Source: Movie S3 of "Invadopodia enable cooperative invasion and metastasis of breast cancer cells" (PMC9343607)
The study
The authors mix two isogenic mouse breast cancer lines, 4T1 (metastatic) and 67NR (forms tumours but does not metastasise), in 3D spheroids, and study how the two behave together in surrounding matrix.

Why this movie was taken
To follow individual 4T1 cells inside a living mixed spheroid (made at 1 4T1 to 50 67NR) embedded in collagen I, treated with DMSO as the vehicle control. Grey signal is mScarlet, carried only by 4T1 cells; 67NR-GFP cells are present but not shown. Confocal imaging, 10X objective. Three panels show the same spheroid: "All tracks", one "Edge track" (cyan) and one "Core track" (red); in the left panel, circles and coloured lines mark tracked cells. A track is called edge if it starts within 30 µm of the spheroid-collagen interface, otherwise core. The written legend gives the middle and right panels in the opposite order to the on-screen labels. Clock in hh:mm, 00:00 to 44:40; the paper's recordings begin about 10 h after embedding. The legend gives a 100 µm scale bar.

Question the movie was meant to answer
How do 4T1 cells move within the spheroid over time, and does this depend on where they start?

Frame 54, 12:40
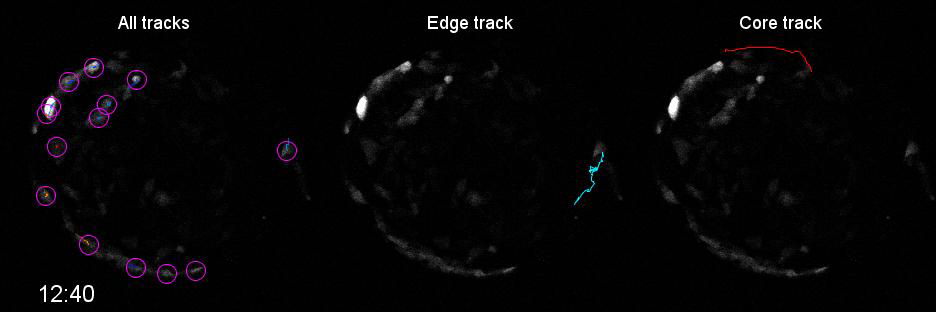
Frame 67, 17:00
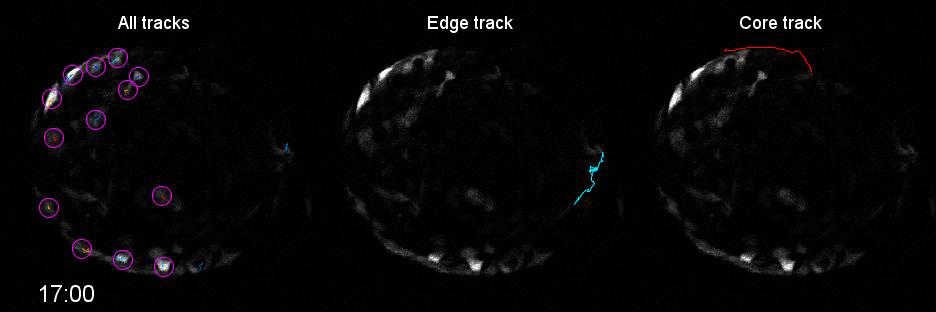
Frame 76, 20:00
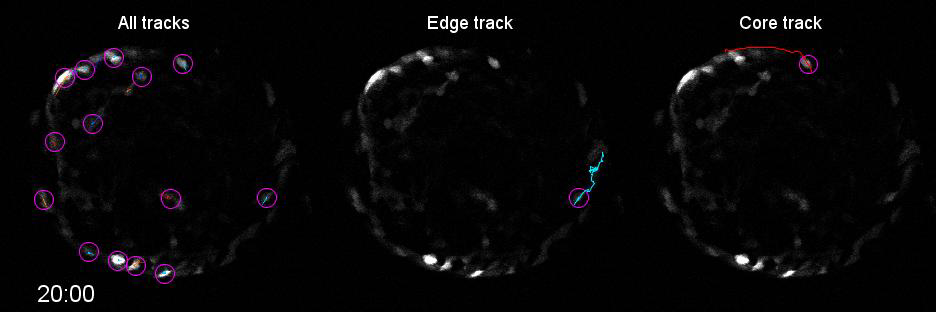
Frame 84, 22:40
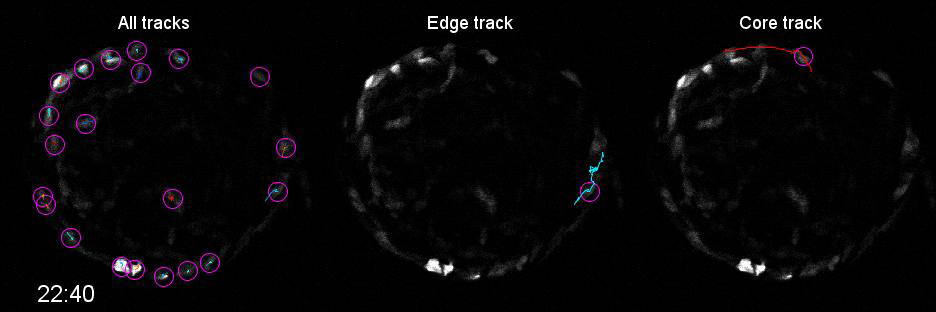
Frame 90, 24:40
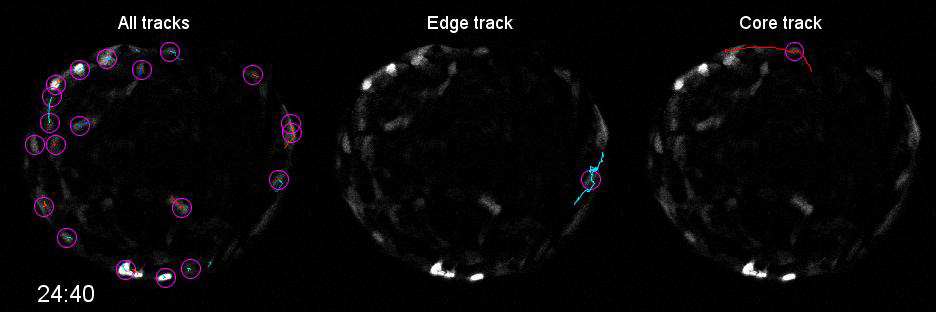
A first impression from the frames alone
A 4T1 cell makes a round trip into the collagen and rejoins the rim. Seen: a thin mScarlet strand separates from a right-hand rim cell at about 11:00. It becomes a compact signal more than a cell length outside by 17:00, stays there for hours, then stretches back and meets the rim again by 24:00. The return takes about two hours and the exit about six. No other 4T1 cell is seen to leave. Inference: exit may be reversible when the cell lacks grip, keeps a hidden tether, or responds to a signal from the spheroid. The faster return suggests a pre-opened path or elastic recoil. Invasion scored only at the end of the movie would miss this cell.

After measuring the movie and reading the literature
One tumour cell seems to leave and return
One tumour cell appears to slide off the visible rim of a living tumour ball, reach the cropped edge of the picture, stay away for hours, then stretch back along nearly the same line and rejoin the rim.

Two things cannot be tested in this movie: whether the cell was truly in collagen, and why it came back. What remains is one event in one movie, with no clear repeat in two other movies that were coarsely sampled and differ in condition.

A 4T1 cell on the right rim of this mixed spheroid does appear to leave and return. From about 10:40 a faint strand lies along the outside of a rim cell, then slides down and outward. By 15:20 its rear is clear of the rim cell. It stays some 30 pixels beyond the nearest visible rim, at least about 23 µm if the figure's scale bar holds, then reaches back and joins the rim by 24:00. Signal in that zone is about zero before and after, roughly 2,500 units on the way out and 2,551 on the way back, with a flat control zone. Position and total brightness match in both directions, so a single returning cell is the likeliest reading.

Against it, the panel ends at 312 pixels and the cell lies across that border for most of its absence. Its compact look is mostly cropping, its furthest reach is unknown, the signal dips at 20:00, and the rejoined object is much brighter. A swap of cells beyond the border is possible. The contrast between slow exit and fast return is also weak, since the leading part reached the border within about two hours.

The return is the most informative part. The front extended towards the rim while the rear stayed put; the rear then moved 31 pixels within 20 minutes. That is how crawling cells move, and disfavours recoil as the main driver. No tether is visible while the cell is away.

The main weakness is the missing surface. 67NR cells are hidden, sections are 15 µm apart, and the 4T1 rim at this angle empties and refills over the same hours. The 67NR movie could not be aligned.

The paper does not report the event in the text searched, Fig. 2 or Fig. S5. No tracking circle enters the outer zone in frames 44-91. Its nearest statement is that rare 4T1 cells crossing onto poly-L-lysine went back. Retractable protrusions and inward steps are known from other breast cancer spheroids.

A single cropped cell of a known general kind: worth a wider field and z-stacks, modest alone.

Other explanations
(a) Different cells out and back, swapped beyond the crop: about 12%. For: cropping, dip at 20:00, brighter re-joiner. Against: unbroken signal, matching total signal, same line.
(b) The cell stayed on the spheroid surface (hidden 67NR tissue, or a wider part above or below the plane) and never entered collagen: about 20%. For: 15 µm z-steps, 0.4 NA; 67NR not shown; the 4T1 rim at this angle empties and refills over 11-18 h. Against: a dark gap of about 30 px with neighbouring rim visible at 18:40-24:00. I tried to get the surface from S4; it failed.
(c) A protrusion of the cap cell, not a whole cell: about 6%. For: starts joined to the cap; such protrusions are published (PMC10605924). Against: it has a rear end that moves away; two objects are marked at the rim afterwards (frame 90).
(d) Drift or bleaching: under 2%; the rest of the rim does not make the excursion, the control box is flat.
(e) Elastic recoil: not excluded as a contribution; no tether seen from about 15:20 to 21:40.

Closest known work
Nearest: PMC9343607 (source; opened): in the rare event of 4T1 cells crossing from gelatin to poly-L-lysine, they migrated back (Movie S10). Same: crossing, then return. Differs: 2D, and return to the more adhesive side; here the cell appears to leave for collagen and return to the rim.
PMC10605924 (opened, passages): MDA-MB-231 spheroids extend and retract 30-100 µm protrusions in collagen at about 21-25 µm/h. Differs: protrusions, not whole cells.
PMC12369984 (opened, passages): blebbing cells from breast cancer spheroids in collagen make nearly equal outward and inward moves. Differs: 15 min steps, not an episode of detaching and rejoining.
PMC11078555 (opened, keyword search, no match).
Left as new: one likely whole-cell out-and-back from a 3D mixed spheroid, n=1. Seven searches showed no such 4T1 report; openly licensed titles and openings only.

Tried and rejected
Drawing the real surface from S4's GFP: first registration was unstable, and a time-shift control gave matched-time scores (7.1) no better than shifted ones (8.2), so S4 cannot be aligned or shown to be the same spheroid. Rim drift: rejected. Long dwell as a compact cell: rejected as largely cropping. Recoil as main driver: disfavoured. Repeats in S5 and S7: none clear, coarse sampling.

